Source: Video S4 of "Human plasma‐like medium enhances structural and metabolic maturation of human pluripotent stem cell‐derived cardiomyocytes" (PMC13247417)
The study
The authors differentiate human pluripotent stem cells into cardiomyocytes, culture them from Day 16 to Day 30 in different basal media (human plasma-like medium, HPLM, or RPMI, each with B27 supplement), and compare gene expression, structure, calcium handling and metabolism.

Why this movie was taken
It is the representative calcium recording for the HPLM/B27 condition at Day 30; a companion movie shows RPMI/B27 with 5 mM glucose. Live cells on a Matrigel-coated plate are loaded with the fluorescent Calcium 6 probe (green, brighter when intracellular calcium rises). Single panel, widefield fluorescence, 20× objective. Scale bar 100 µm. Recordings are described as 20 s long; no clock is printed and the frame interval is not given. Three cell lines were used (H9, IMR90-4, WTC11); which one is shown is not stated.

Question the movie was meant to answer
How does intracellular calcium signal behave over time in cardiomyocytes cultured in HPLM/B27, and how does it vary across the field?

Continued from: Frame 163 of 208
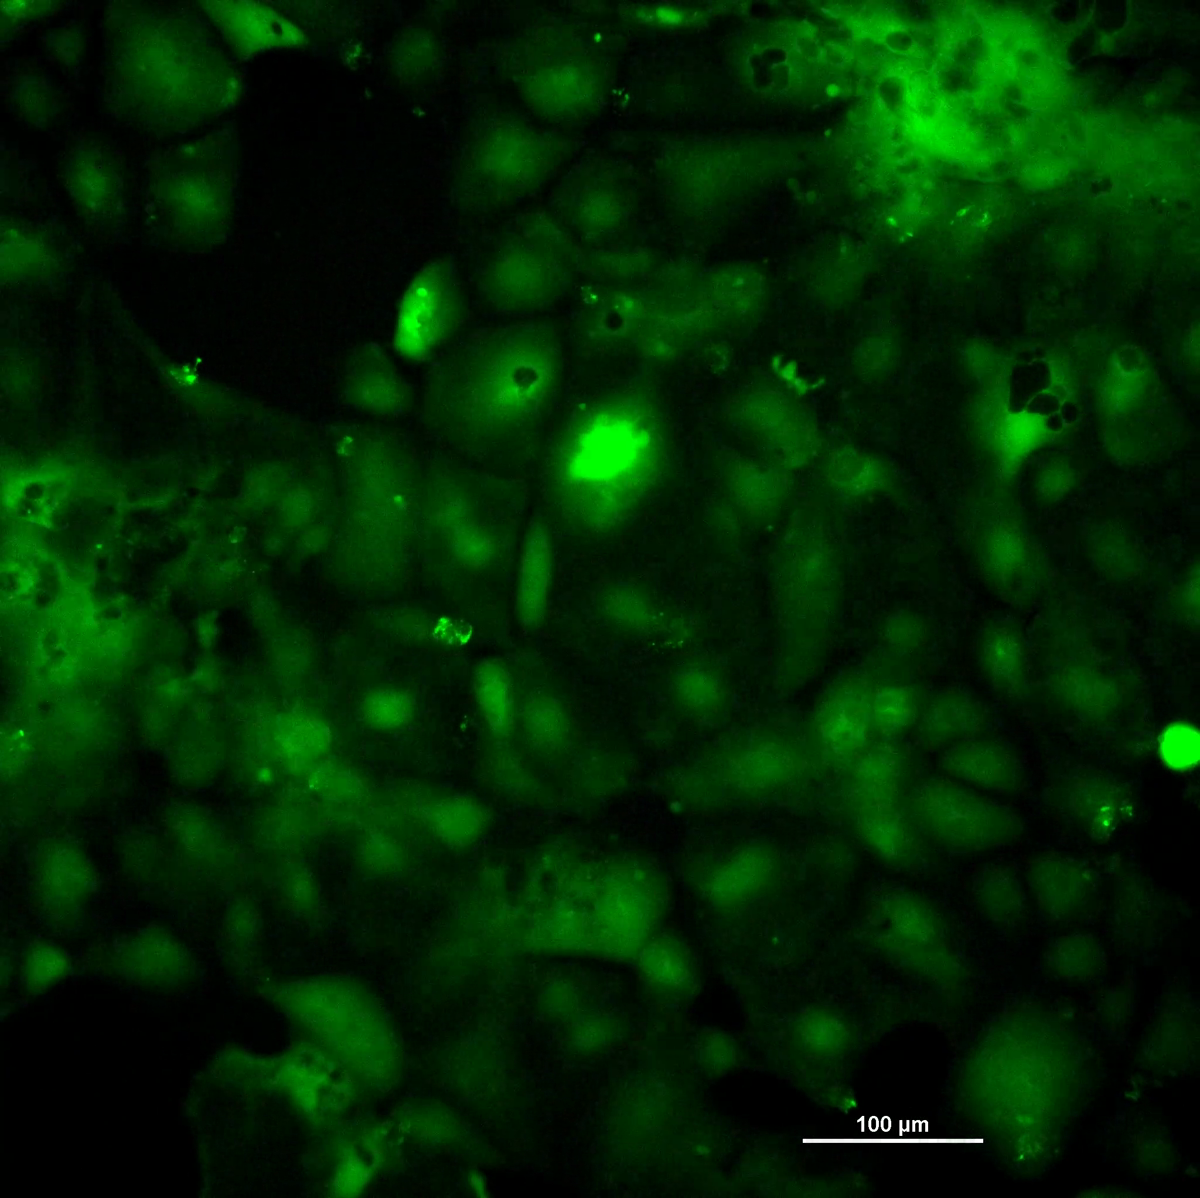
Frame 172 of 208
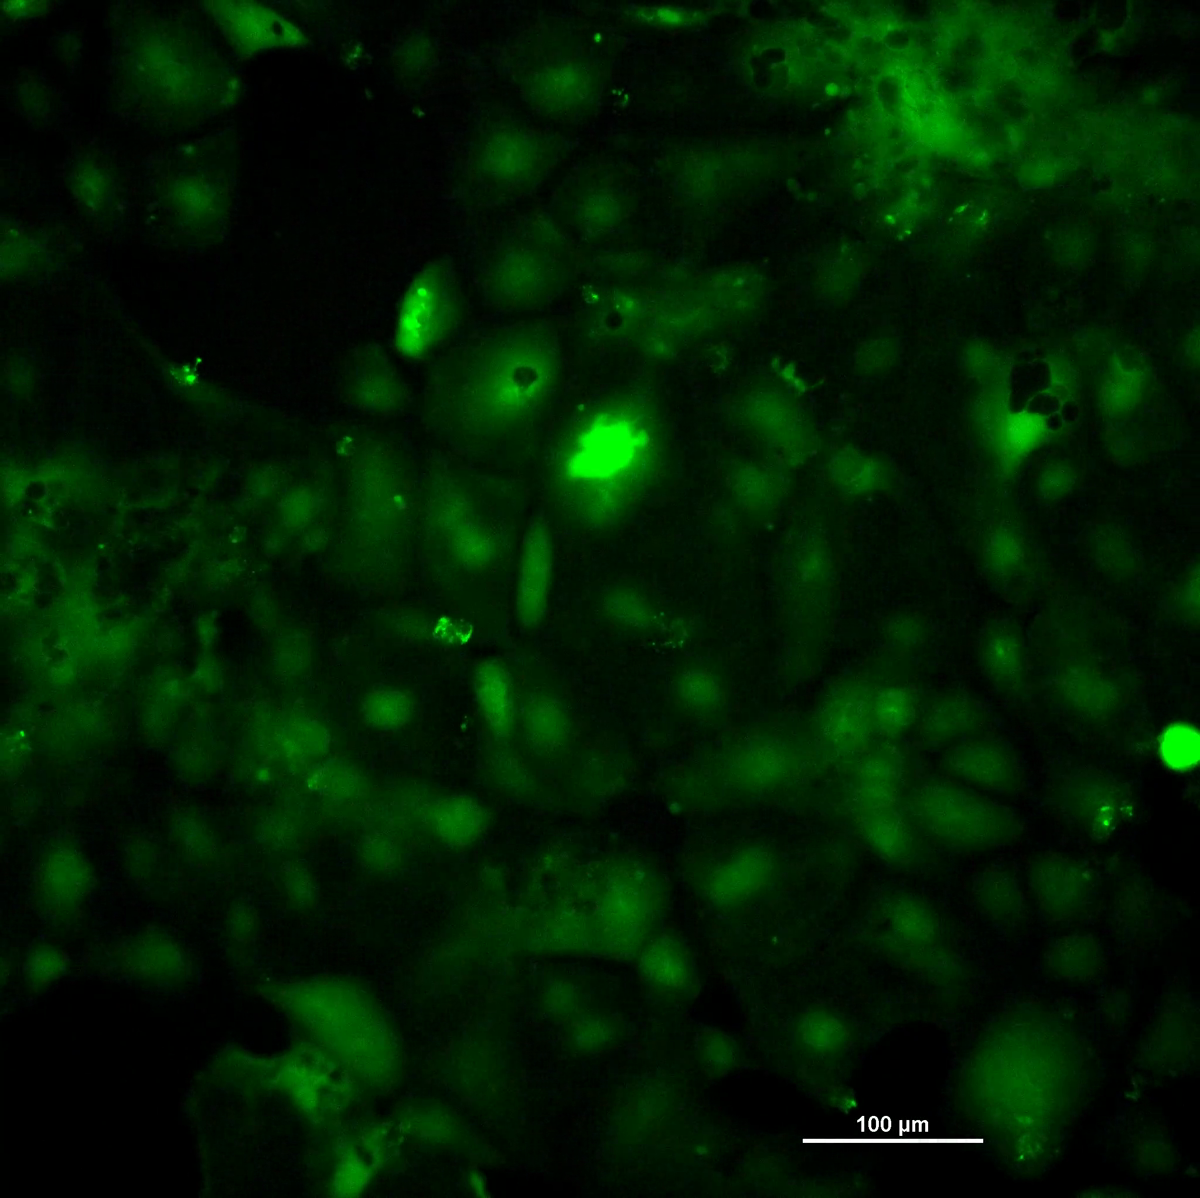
The cardiomyocytes clear the seventh beat's calcium and return towards diastole. Both clumps and the flat cells around the upper gap lose signal fastest up to about frame 167, then fade only slightly from 169 to 172, with no early second rise. Removal, probably by SERCA and the exchanger, therefore shows no obvious slowing after seven beats. The upper-right and left-hand clumps both take about three to four frames to lose half their rise, so clearance runs at a similar pace at the two ends of the field.

The long flat cell drains along its length until its centre stands out. In the small cell above it, the rim fades as the cytoplasm clears, while the interior stays the darker part. The bright wedge beside the vacuoles becomes more compact as the surrounding signal falls, fitting relaxation.

The slender cell and the broad cells bordering the lower gaps barely change, so calcium handling remains uneven across the field. The next upstroke is due near frame 184.

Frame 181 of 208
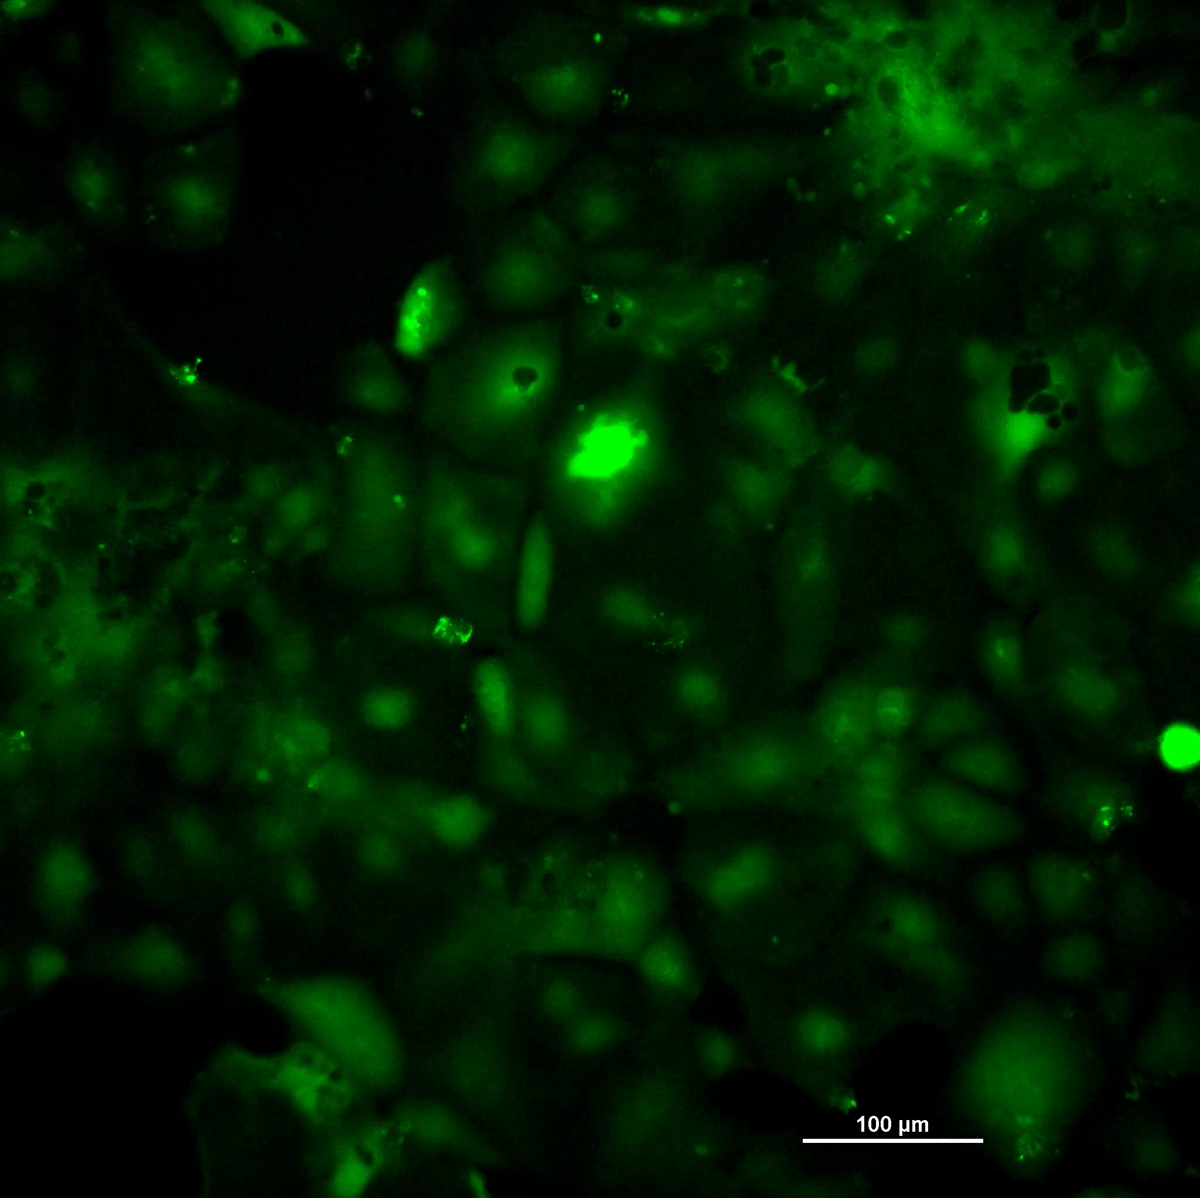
The cardiomyocytes rest in diastole throughout. The left-hand clump and nearby flat cells lose only a last trace of signal, mostly by about frame 175–177, and then calcium holds level to 181. Little net calcium is now moving, so SERCA and exchanger removal probably balances the small diastolic leak and entry.

The pause also probably readies the next beat. In other cardiomyocytes, L-type channels recover from inactivation and ryanodine receptors from refractoriness during this time, while the sarcoplasmic reticulum makes its refilled calcium available again. That would help explain why the transients seen so far recruit the same regions so consistently, though this dye shows neither channel state nor store content.

No cell group fires early or shows a visible wave, and the vacuolated cell keeps its relaxed shape, so nothing here suggests that store release is escaping the beat's control. The eighth upstroke, due near frame 184, has not visibly begun.

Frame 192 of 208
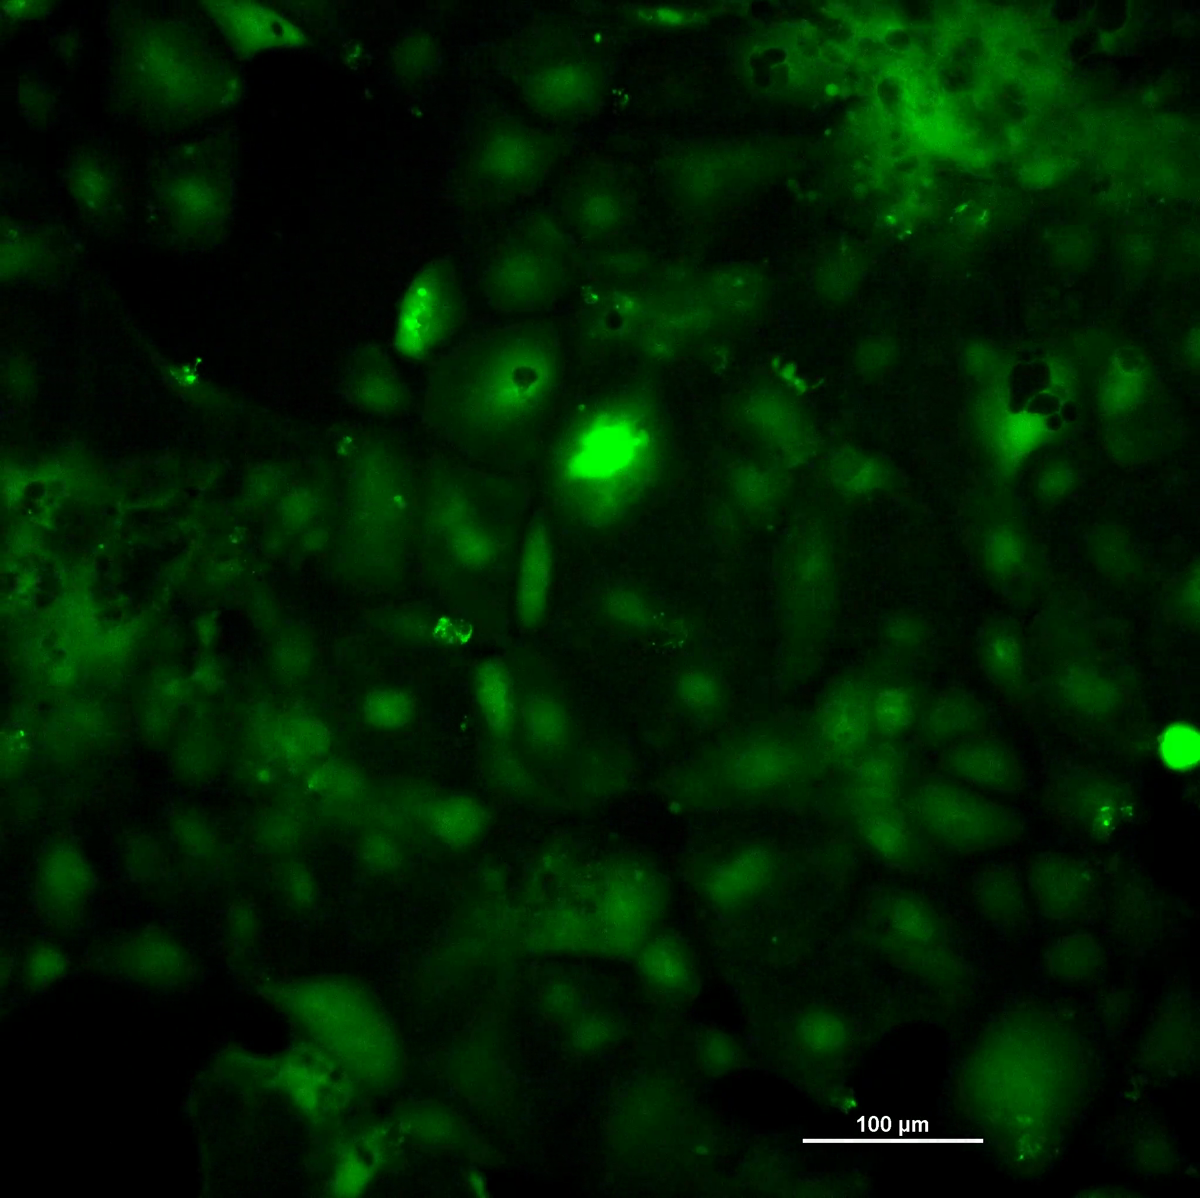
The cardiomyocytes fire an eighth shared transient on schedule and clear most of its calcium. Calcium stays diastolic through frame 183, jumps at 184, peaks around 186–187, and falls from about 188 to near rest by 192. The interval is again 25 frames, so no drift in rhythm is apparent over eight beats.

Both sides start in the same frame. At 184 the upper-right clump has made about 70 per cent of its rise and the left-hand clump about half, and by 185 the left is most of the way up. As in the seventh beat, this could be a lag of less than a frame or a slower rise on the left. The rise is now much weaker in the central flat cells than in early beats, while the upper-right clump keeps about three-quarters of its second-beat size. Bleaching dims every region, but an even loss would not spare one clump this way, so either the dye is lost unevenly or these cells release less calcium.

The small cell's dark-centred rim returns at 184–185 and fades with recovery. The vacuoles narrow at 184 and recover by about 188, whereas the left-hand clump's cavities remain about a third displaced at 192, probably because relaxation there trails calcium clearance.

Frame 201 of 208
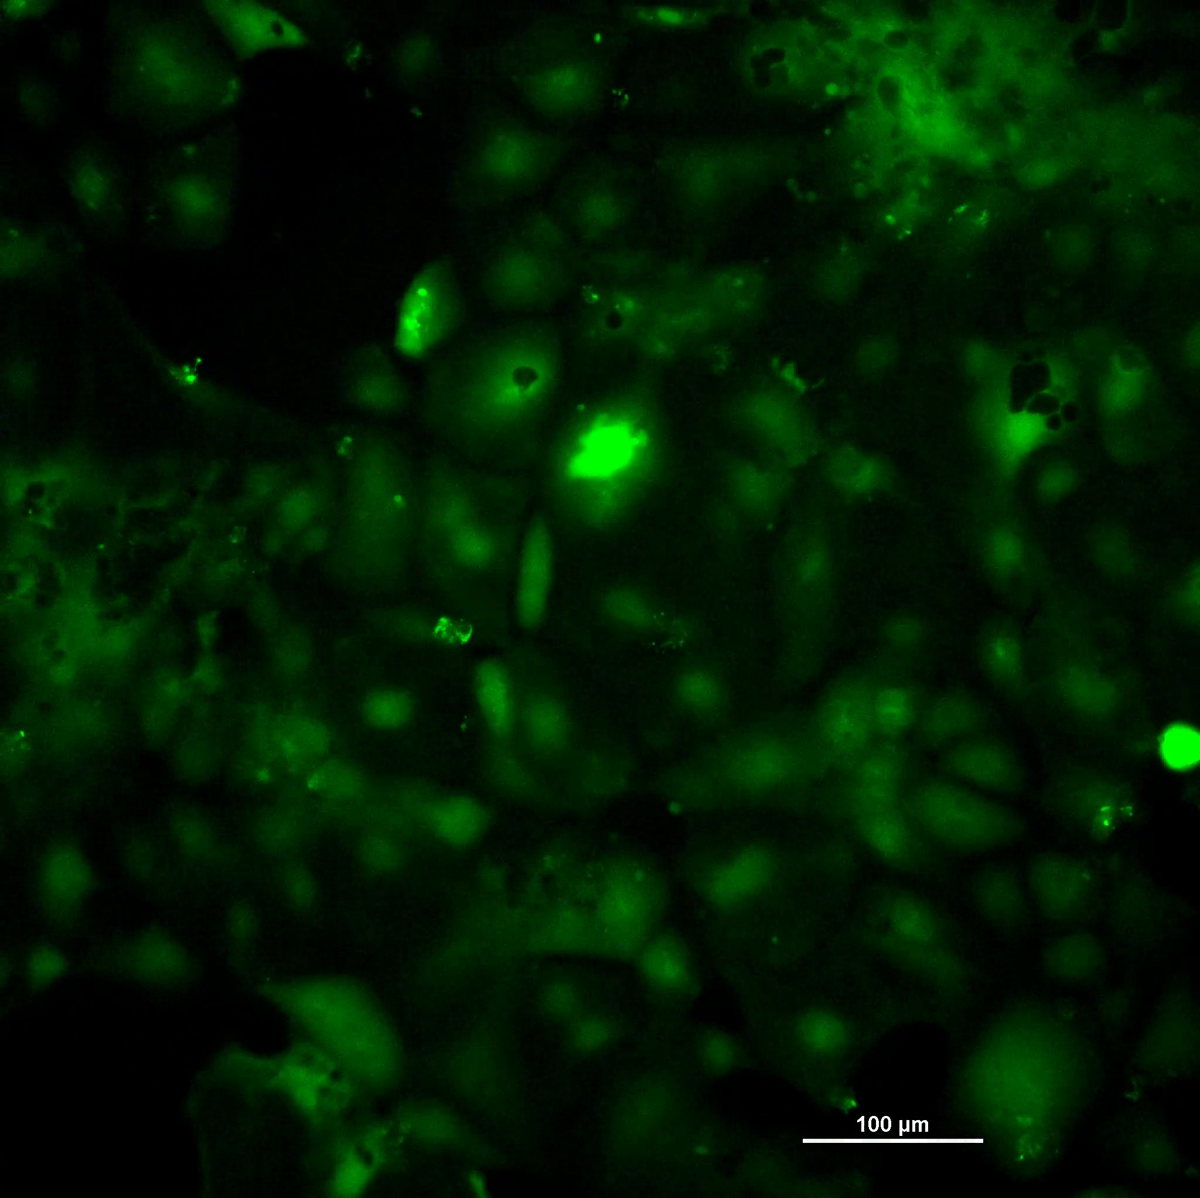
The cardiomyocytes finish clearing the eighth beat's calcium and rest in diastole. The left-hand clump, the upper-right clump and the long flat cell lose only a little more signal, mostly by about frame 197, then hold level to 201. This is the slow end of recovery, when SERCA and the exchanger have little free calcium left to remove. No early beat or visible wave interrupts it, so stores again show no large spontaneous release.

The vacuoles hardly change shape from 192 to 201, as expected of tissue that has finished contracting. In the small cell above the long flat cell, the rounded interior remains visibly darker than the cytoplasm beside it even at rest. It is therefore probably a fixed structure, perhaps the nucleus or a body that has lost its dye, and not a compartment revealed only by the beat.

At this rhythm the ninth upstroke is due near frame 209–210, probably just after the recording ends.

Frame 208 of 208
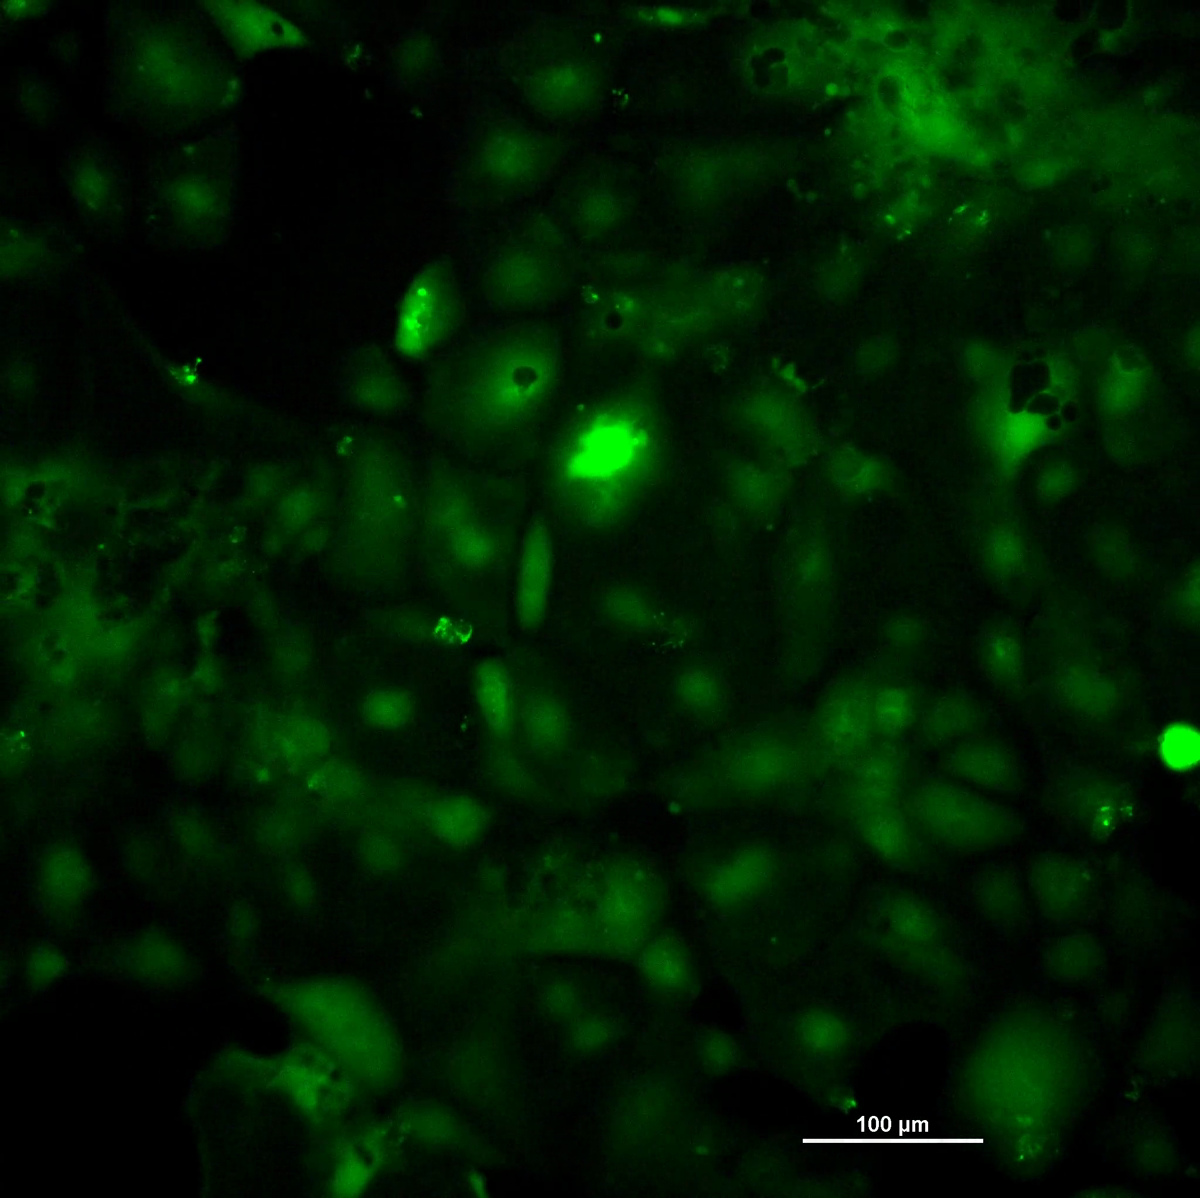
The cardiomyocytes stay in diastole to the end, with calcium level in both clumps, the long flat cell and the flat cells between them. No cell group fires early, and the vacuolated cell holds its relaxed shape. The ninth upstroke, due near frame 209–210, has not begun, so the recording ends within the expected pause and does not suggest a missed beat.

Over the whole recording, the coupled cells fired eight shared transients about 25 frames apart, or about 25 beats per minute if 208 frames span 20 s. Each returned to rest without visible build-up, suggesting that SERCA and exchanger removal matches release, although bleaching could hide a slow rise. Gap-junction conduction probably links the clumps. The third and fourth beats were caught with the upper-right ahead, so excitation probably enters from the upper side, and the pacemaker's site remains unknown. The slender cell barely responded, and the transient shrank most in the central and lower flat cells, so calcium cycling is regular in time but uneven across the field. Any effect of HPLM requires the RPMI comparison.

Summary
Human stem-cell-derived cardiomyocytes drive a repeating calcium cycle. As known from other work, each action potential opens L-type channels, ryanodine receptors release stored calcium, the cell contracts, and SERCA and the sodium-calcium exchanger clear the calcium. This movie shows the resulting cytosolic calcium, but not those channels and pumps. The sheet fired eight shared transients, with upstrokes at frames 8, 33, 58, 83–84, 109, 134, 159 and 184. If 208 frames span 20 s, that is one beat every 2.4 s, about 25 per minute. Each transient made most of its rise within one frame, peaked two or three frames later, lost half its height in about three to five frames and most of it in about ten, and left roughly half the cycle near rest. The clumps moved by about half a micrometre, with the left-hand clump shifted furthest shortly after its calcium peak, and the vacuoles narrowed briefly at each well-sampled upstroke, consistent with contraction.

Resting signal falls throughout, and the cell-free gap dims too. Bleaching probably contributes, so stable resting calcium can be claimed only over single beats; a slow rise could be hidden.

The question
Calcium rises and falls regularly, every 25 frames, with no visible early or missed beat. Both clumps and many flat cells take part, while the slender cell and the broad cells near the lower gaps change little. The edge sphere is saturated and cannot be judged. Near-simultaneous responses suggest electrical coupling. Peak frames 11, 36, 61, 86, 111, 136, 161 and 186, compared with diastolic frames 26, 107, 156 and 208, show this best.

The movie answers clearly for rhythm and broad regional pattern, but only partly for amplitude, kinetics and wave direction. Bleaching, saturation, stacked-cell light and the frame rate limit those. The companion RPMI recording also dims and also beats as a sheet, but with intervals of about 11–16 frames and two pauses about twice as long. One field of each, with the cell line unstated, cannot show an effect of HPLM without replicates.

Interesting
First, excitation probably enters from the upper side, strongest at the upper right. At frame 58 the upper-right clump is half risen and the upper edge a third to half, while the left-hand clump is still at rest; at 83 only the upper right has begun. Both sides are up one frame later, over 500 µm apart, which suggests roughly 5 mm/s or faster and favours action-potential conduction over calcium waves within cells, at about 0.05–0.1 mm/s (PMC13754233). Confidence is moderate. Faster voltage and calcium imaging over a wider field would map activation.

Second, the transient shrinks unevenly. From the second to the eighth beat the upper-right clump keeps about three-quarters of its rise and the left-hand clump about half, but several central and lower regions only about a fifth, although their resting signal falls less. Uneven dye loss or weakening calcium release could explain this. The shrinkage is clear, its cause is not. A ratiometric indicator and lower illumination would separate them.

Third, the small cell above the long flat cell shows a dark-centred rim with each later beat. Its core starts brighter than its cytoplasm, fades to about a quarter and ends darker, which unmasks the rim. The core rises with the cytoplasm and falls no later, so the movie does not show the slower nuclear calcium reported in other stem-cell-derived cardiomyocytes (PMC6466844). Bleaching or dye loss from a rounded body is more likely; the bright body beside the vacuoles fades similarly. Nuclear- and cytosol-targeted indicators, with viability staining, would test this.

